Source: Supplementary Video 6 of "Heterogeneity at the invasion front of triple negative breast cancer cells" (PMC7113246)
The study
The authors grow human triple negative breast cancer cells as a three-dimensional mass (a "tumoroid") in a fluidic device. Cells are injected into one channel moulded in a collagen gel, the channel is sealed, and growth medium is perfused through a neighbouring channel. They compare established cell lines and patient-derived xenografts, and analyse gene expression in cells inside and outside the tumoroid.

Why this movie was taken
It is one of the time lapses that document how each sample behaves in the device. Here the cells are patient-derived xenograft PDX#2 (vari004), from a primary tumour grown in mice and depleted of mouse cells; 1 million cells are injected. It is label-free phase/brightfield imaging, with no fluorescent marker. The view shows the cell-filled channel running vertically, with collagen gel on both sides. Images were taken on days 0-1, 3-14, 16-21, 26-27 and 30-31, so frame intervals are uneven; the list gives 24 days but the file has 23 frames. No scale bar or clock is printed.

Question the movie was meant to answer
How do the tumoroid and the surrounding collagen change over about a month; do cells stay in the channel or enter the gel, and if so when and how far?

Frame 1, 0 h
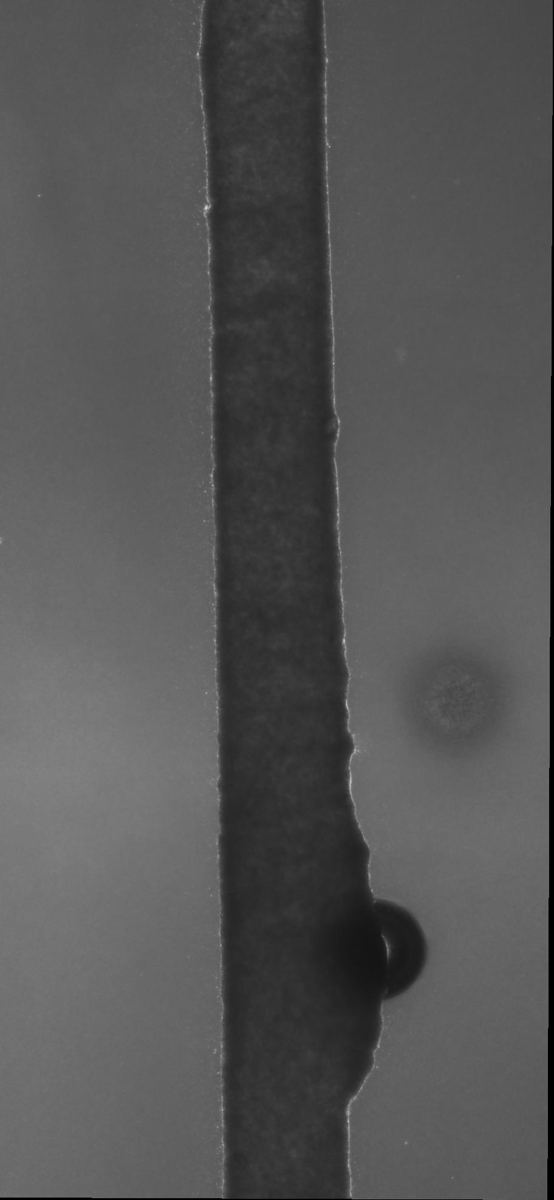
The patient-derived breast cancer cells have been packed into a channel moulded in collagen I-type matrix, presumably as a dense suspension that must now re-establish cell-cell contacts and compact into a tissue-like mass. Such a mass depends on nutrients and oxygen that diffuse through the gel from medium perfused in the neighbouring channel, so its core could become starved while its edge stays well supplied. In other breast tumours, cells at such an edge can enter collagen by squeezing through its pores, by pulling on and aligning fibres, or by cutting them with matrix metalloproteinases, either singly or as cohesive strands. The movie asks whether this xenograft does any of that over a month, or stays confined.

At the start the cells fill the channel from wall to wall, so densely that the column blocks most of the transmitted light and individual cells cannot be resolved. The boundary with the collagen is sharp, with no strands or protrusions crossing it, and the gel looks empty apart from fine specks near one wall, probably debris or gel irregularities. The mass bulges on one side beside what is probably a trapped bubble; because this is present at loading, it reflects the mould's shape, not invasion.

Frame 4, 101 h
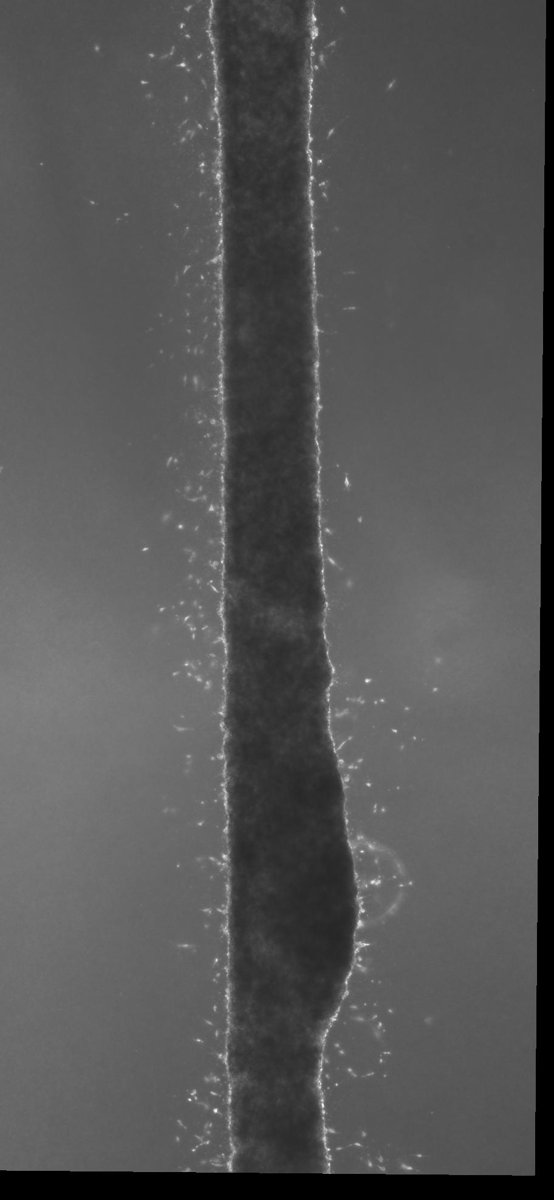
Cells from the xenograft are now invading the collagen, mostly as individuals. Only a few had crossed the wall by 34 h; by 68 h they had left patchily on both sides, and by 101 h they are more numerous, the farthest roughly a channel width away. Many are spindle-shaped and separate from the mass and from one another, some pointing away from the wall, which suggests mesenchymal-type migration. The lag probably reflects recovery, adhesion and matrix remodelling. Whether these cells use proteases or squeeze through pores cannot be seen, and a few surviving mouse stromal cells cannot be excluded.

Meanwhile the straight part of the mass narrows by about a quarter and the bulge by about a fifth, mostly by 68 h, and no gap opens at the wall. It probably compacts by cell-cell adhesion and actomyosin tension, drawing the attached gel inward. Cell loss is probably a minor cause, because the study's other xenograft narrows by nearly half in its first few views with few cells outside. The bubble has gone, leaving a faint outline that cells have since entered.

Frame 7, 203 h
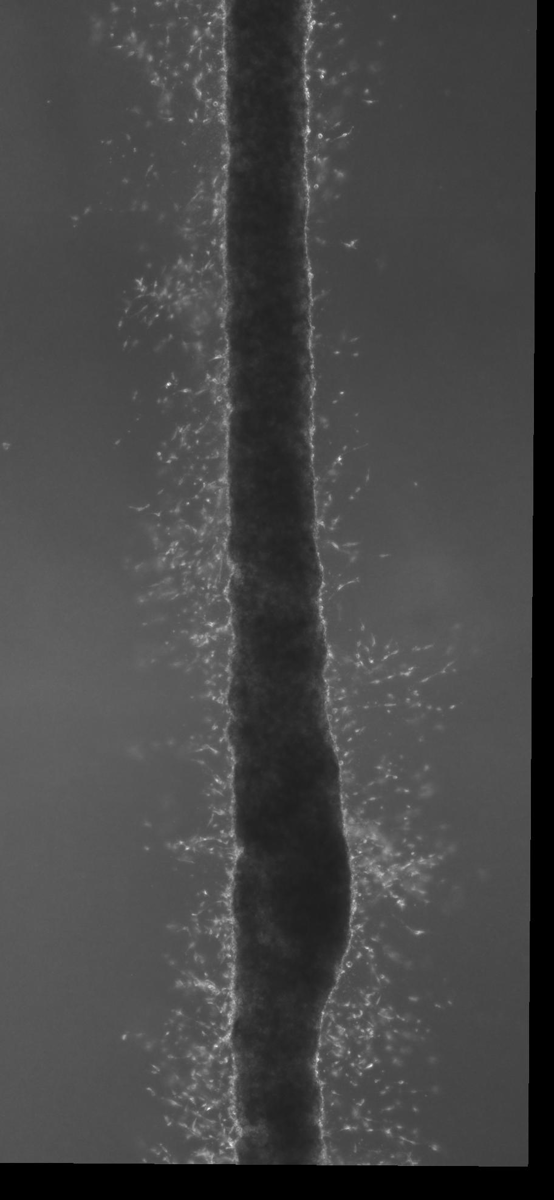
The invasion is now filling in more than it is advancing: many more cells occupy the collagen, but the main front moves out by only about a third to half a channel width over this interval. Beside the widening of the mass, the farthest cells had nearly reached their present distance by 135 h, and later cells mainly populate the space behind them. Continued exit from the mass, division within the gel, or both could explain this.

By 203 h some spindle-shaped cells there form short, outward-pointing files, probably along collagen fibres aligned by traction or tracks opened by earlier cells, though neither is visible. Most cells still look separate, so this is not clearly collective invasion. Entry is patchy: cells crowd the former bubble site, perhaps because its matrix is looser, while the upper stretch of the same wall stays sparse.

The mass narrows by roughly another tenth and its edge becomes slightly uneven, consistent with further compaction plus cell loss into the gel.

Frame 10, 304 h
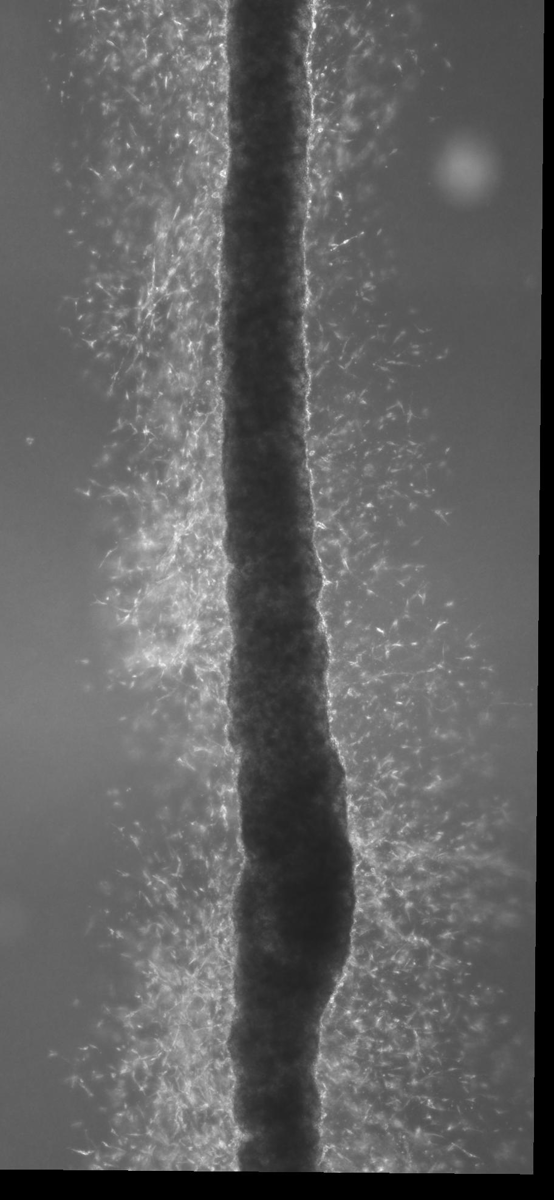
Invasion is now both advancing and filling in. The front moves out by about half to one channel width over this interval, and cells near the bulge reach the edge of the imaged field, so their full range is no longer measurable. The sparse upper stretch of the wall is now colonised too, so entry there was delayed rather than blocked. Blurred cells among sharp ones show that they occupy several depths of the gel.

The mass has stopped compacting and begun to recover: it is narrowest around 203-237 h and a few percent wider by 304 h, although the resolvable population outside has at least doubled. Either division inside the mass more than replaces the cells that leave, or invaders multiply in the collagen while the gel yields; no divisions can be resolved. Dense patches beside sparse stretches could reflect local proliferation or easier matrix.

Most cells remain individual spindles. Near the bulge, some line up in outward streaks that persist and thicken from 271 h, probably along shared tracks or traction-aligned collagen; these do not prove cohesive strands. On the more crowded side, by contrast, cells behind the front increasingly lie along the channel. Crowding or realigned fibres could turn them there.

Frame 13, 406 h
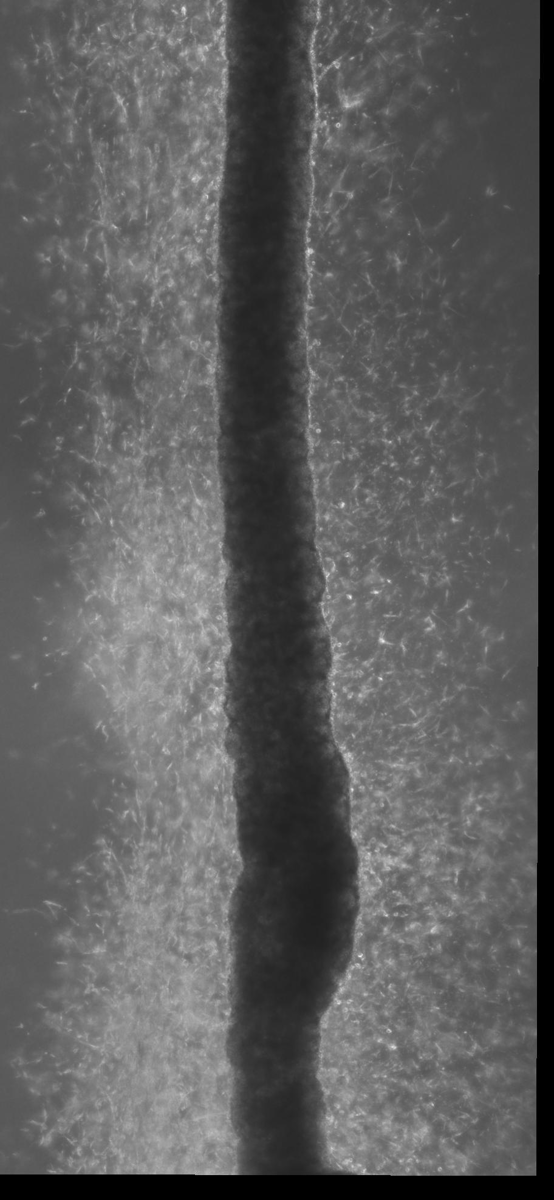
The invaders now form an almost continuous population in the collagen. On the more crowded side, cells fill the sparse gap opposite the bulge and pack until they overlap through the gel's depth, while the front gains roughly half a channel width. On the other side, cells stay more separate but reach the edge of the imaged field along much of the lower half, so their range there is only a minimum.

The mass does not shrink as it supplies or seeds this population; it widens by about 5-9% and lengthens slightly. That favours continued division within it, in the collagen or in both, though swelling or gel relaxation could contribute. The lasting difference between sides may reflect matrix structure, medium supply or fluid pressure: prostate tumoroids in a similar device invaded farther on the side away from the perfused channel (PMC5589910), but which side is perfused is not marked here.

Across most of the crowded zone, cells and streaks now run along the channel rather than outward, possibly through crowding or collagen realigned by traction. Beside the bulge, cells still point mainly outward, but the distinct streaks have dissolved into the crowd, which weakens the case for stable strands. Scattered individuals still lead the front.

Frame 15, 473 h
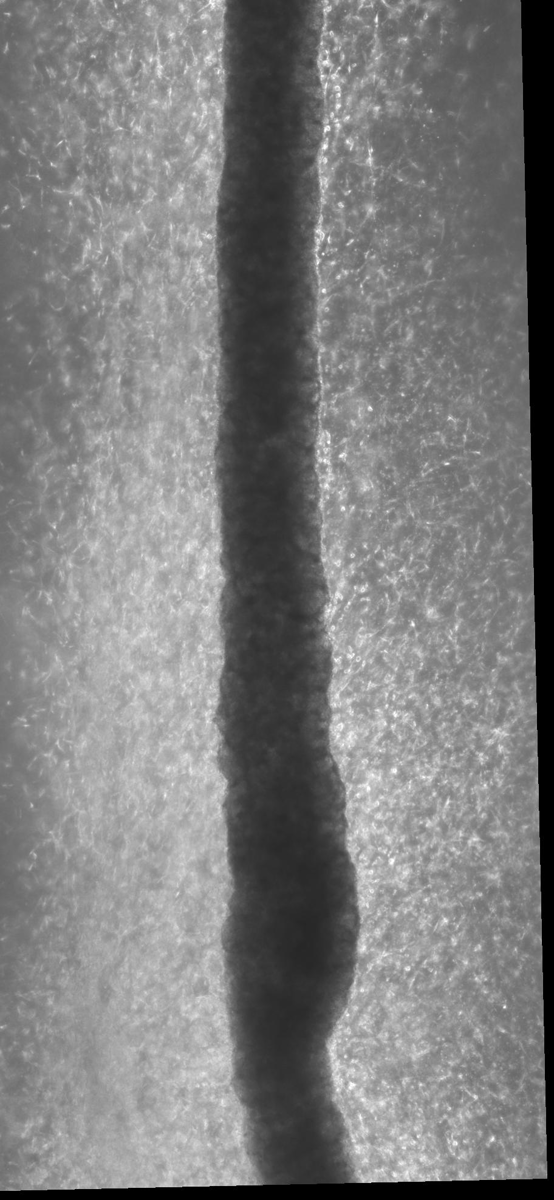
The invaders have now spread through nearly all of the visible collagen. On the crowded side, the gap opposite the bulge keeps filling, and the front gains roughly half a channel width. Scattered cells reach the edge of the imaged field along much of that side too, so range is now only a minimum on both.

Behind this front, overlapping cells merge into a haze where few individual spindles can be resolved. The other side also thickens, especially around the bulge, and its cells begin to lose their outward orientation, so the two sides differ less. Only its far upper region stays sparse, although more bright, rounded cells sit along the wall there. They could be newly emerging, dividing or dying.

The mass persists as a continuous column and is about 10-15% wider, mostly after 440 h, while its length grows only about 2%. Magnification therefore cannot explain the widening. Its lower end also swings by several degrees toward the less crowded side, so the column itself is bending, perhaps because growth or uneven pull from the gel acts on a body held at its ends. Proliferation in the mass, the gel or both probably sustains growth and invasion together.

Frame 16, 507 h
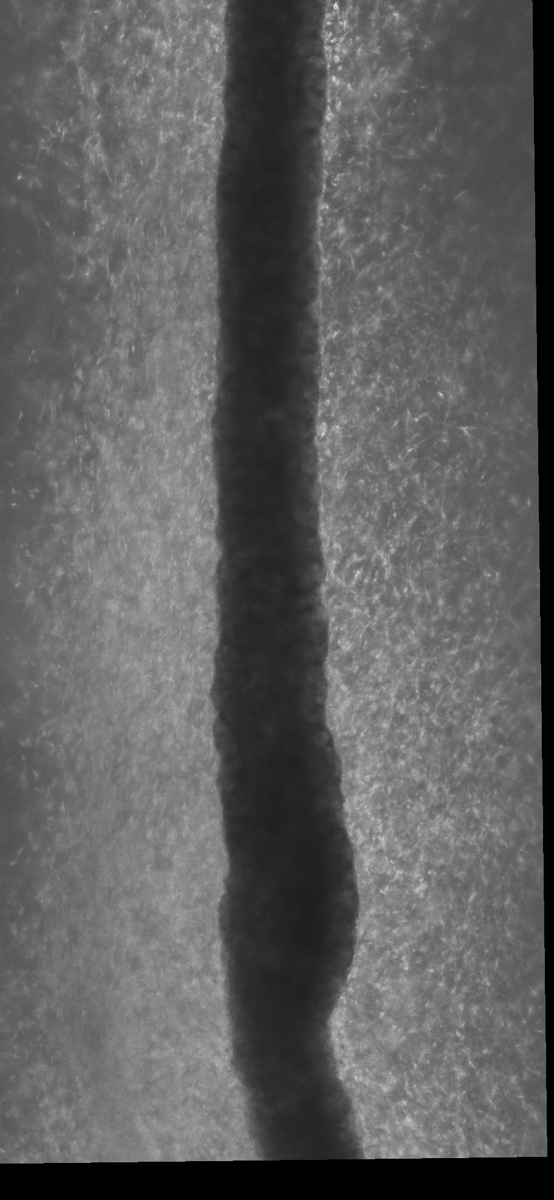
The xenograft is now consolidating ground it already holds, with little further advance. The clearest change in the gel is in the far upper stretch of the less crowded side, the last sparse area, where spindle-shaped cells now stand out in the collagen next to the wall, many oblique to it or running along it rather than straight outward. Fewer bright, rounded cells line that wall than at 473 h. This fits rounded cells having emerged, spread and moved into the gel better than widespread death, but a different focal plane could also hide them, and individual cells cannot be followed across this gap.

On the crowded side, cells remain a dense haze with faint streaks along the channel, and the outer front shows no clear gain. The whole image is darker, so the dimmer gel does not mean cell loss.

The mass keeps its width to within a few percent and remains opaque, with shallow lobes along its edge that could be local growth or uneven pulling on the wall. Its lower end bends by about another 5 degrees toward the less crowded side, so the column is still deforming even though its girth holds. Continued division probably still offsets cell exit.

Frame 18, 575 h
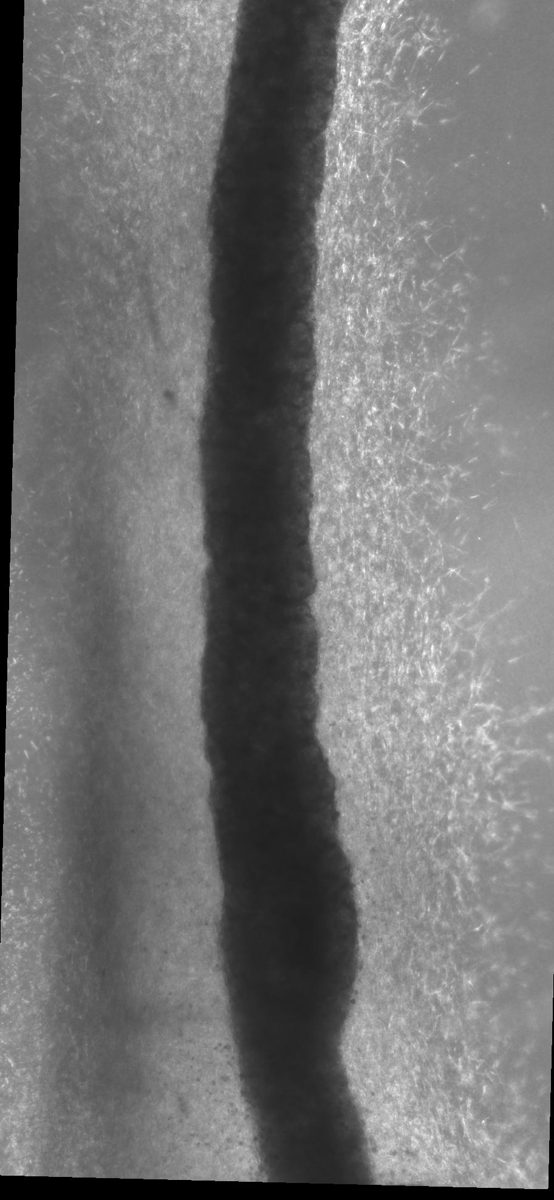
The invaders are mainly densifying behind a front that hardly advances. On the less crowded side they now form a thick, overlapping band beside the mass, in which most cells lie along the wall, while long, outward-tilted spindles fringe its margin. Beside the upper bulge, some of these join into branching streaks that reach farther out, probably following shared tracks or pulled collagen. Elsewhere the band looks narrower in places and the gel beyond it smooth. Some of that gel has only now come into view, and sharp cells lay at the same distances at 541 h, so a different focal plane is likelier than retreat.

On the other side, more cells appear at the far edge of the lower half, so invasion there probably continues outward. The broad shadows change shape and place between observations, so they are probably optical and do not show cell loss.

The straight part of the mass widens by about 5-10% while the bulge does not, so magnification alone cannot explain it; proliferation or gel relaxation could. The upper stretch also tilts by about 5 degrees, so the whole column now bows toward the crowded side. Growth against fixed ends or stronger pull from that side could bend it. New dark specks near its lower end may be dying cells or debris.

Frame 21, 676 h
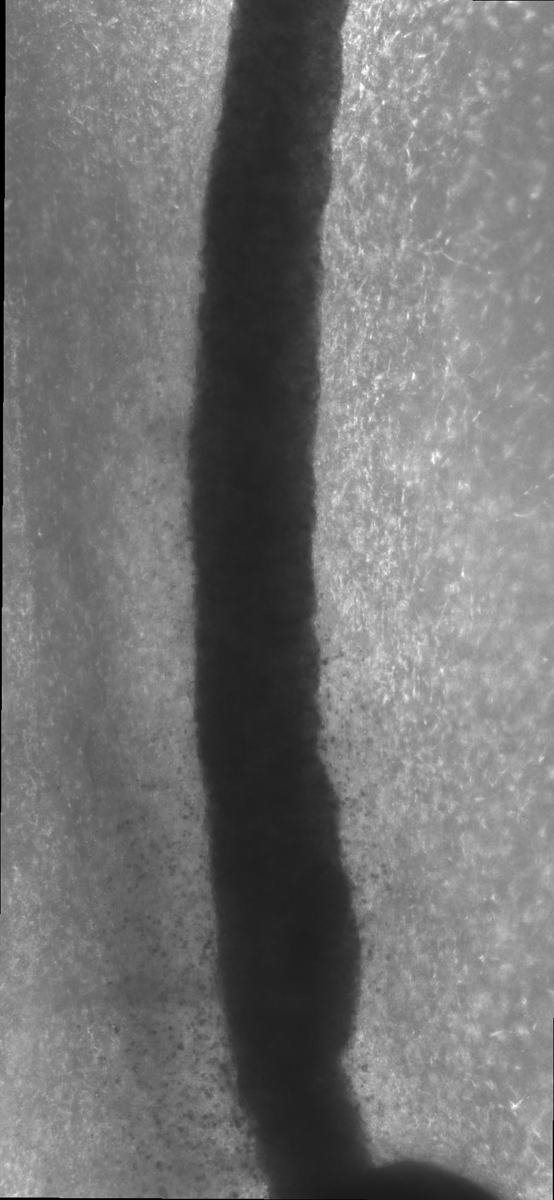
The invaders again show sharply in the outer gel of the less crowded side, so the stall at 575 h was temporary and may have been partly a matter of focus. Spindles beside the bulge reach the field edge by 609 h; in the last step, cells appear throughout the remaining gel, including the far upper region. Many are blurred, so they probably lie at another depth, and a focus change may reveal some that were already there. This step probably also spans the unrecorded days 22-25, so the migration need not have been sudden.

Small dark bodies multiply in the collagen beside the mass, mainly around its lower half and most clearly on the crowded side, then farther up the wall. They are probably dying cells or debris, perhaps from crowding and poor supply, but no viability marker confirms this.

The upper straight part of the mass widens by about 15%, the stretch just above the bulge by only a few percent, and the column lengthens by about 2%. This favours continued growth or gel yielding over magnification. A dark, rounded body beside its lower end could be a bubble or outgrowth.

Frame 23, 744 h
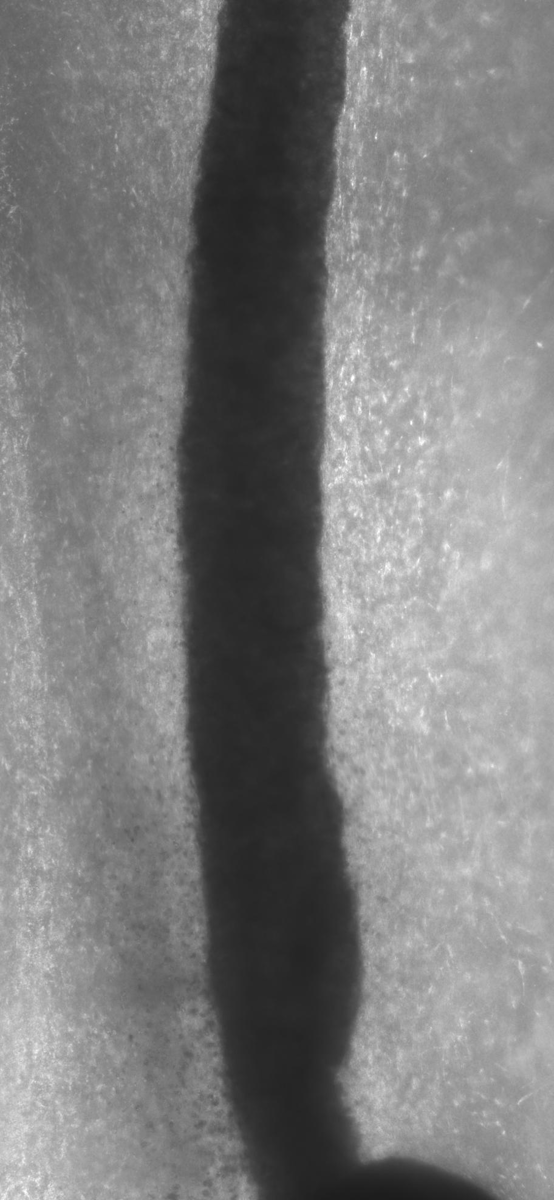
The mass is still growing or pushing outward while the surrounding collagen stays populated after a month. Its straight part widens by about 13%, in two steps, while its length grows only about 1%. Magnification therefore cannot explain it; division probably does, with gel softening by the invaders as a possible aid. The earlier compaction has been more than reversed: the straight part is now about 15-20% wider than at loading.

By 710 h the invaders beside the middle of the mass form a broader, denser band. At 744 h they look sparser and the outer gel smoother, but blurring and uneven brightness make a focus change likelier than retreat or death. The dark bodies also fade, especially beside the bulge, so their clearance is uncertain. Along the upper wall of the less crowded side, the lengthwise order of the invaders is now most distinct, as fine streaks parallel to the mass. These could be cells or collagen squeezed and realigned as it expands.

The rounded body at the lower end keeps a similar curvature but lies closer to the bulge, so it may have shifted or grown slightly; its nature stays open. Overall, the xenograft maintains and enlarges its mass while invading mostly as individuals, from the first views to beyond the imaged field.

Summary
The xenograft works as a dense reservoir of cells that maintains itself while seeding invasion into the surrounding collagen. Times follow the evenly spaced labels; imaging was uneven, so later labels, especially from about 470 to 640 h, probably run several days late. At 0 h the cells fill the channel behind a sharp boundary. A few cross by 34 h, more leave patchily on both sides by 68 h, and they reach about a channel width by 101 h, mostly as separate spindles. Meanwhile the mass narrows by roughly a third by 203 h, probably through adhesion and actomyosin tension. Cell loss is a lesser cause, since the study's other xenograft narrows more with few cells outside.

Entry starts patchily, then fills in: sparse stretches are colonised by about 304 h, and by 473 h overlapping invaders occupy most of the gel in view. Outer gel on one side looks smooth at 575 h, at least partly through focus and a shifted view, and holds cells by 676 h. The mass is narrowest around 203-237 h, then widens, slightly by 304 h and fast after 440 h, ending about 15-20% wider than at loading. It also lengthens by roughly a tenth and, between 440 and 575 h, bows toward the crowded side. Ongoing division probably supplies both growth and invasion, although no divisions are resolved.

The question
The cells do not stay confined: they enter collagen on both sides, beginning between 0 and 34 h. They extend about one channel width by 101 h, slightly farther by 203 h, and to the field edge, at least roughly two widths, near the bulge by 304 h and along much of both sides by 473 h. The mass compacts early, then re-expands beyond its starting width, remaining continuous to 744 h.

The movie answers clearly whether and roughly when cells invade (0, 34, 68 and 203 h), but only partly how far, because the field edge, focus changes, missing scale and recording gaps limit measurement. Changes in collagen itself are only inferred, and cell identity is unconfirmed.

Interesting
The mass first compacts, then widens and bows while surrounded by a large invading population (203, 473, 575, 744 h). Width rises by about three quarters from its minimum, far more than length, so magnification cannot explain it. Proliferation may overtake contraction, or invaders may soften the gel; bending could come from growth against fixed ends or uneven pull. In prostate tumoroids in a similar device, the proliferation marker Ki-67 was strongest at the tumoroid edge and in invaders (PMC5589910). I am sure of the widening and bending, less of their cause. EdU labelling, gel stiffness measurements and myosin or protease inhibition would separate these.

The invaders turn. Outward-pointing spindles and files are prominent early, especially beside the bulge, but cells on the crowded side lie mainly along the channel by about 304-372 h, and those on the other side follow between 440 and 541 h. On the crowded side the turn comes before most of the widening, so expansion of the mass cannot be its only cause; crowding or cell traction may realign collagen. Cancer cells in oriented collagen invade less across fibres than along them (PMC8887745), so such a turn could slow outward spread. I am fairly sure of the pattern and unsure of the mechanism. Second-harmonic imaging with tracking of labelled cells, with and without contractility inhibitors, would test it.

Dark bodies accumulate in collagen beside the mass, mainly around its lower half, from 575 h. They could be dying cells or debris in a poorly supplied zone, but focus affects their visibility, so confidence is low. Viability and caspase staining, with hypoxia probes and altered perfusion, would test this; human-specific markers would show whether they are tumour cells.

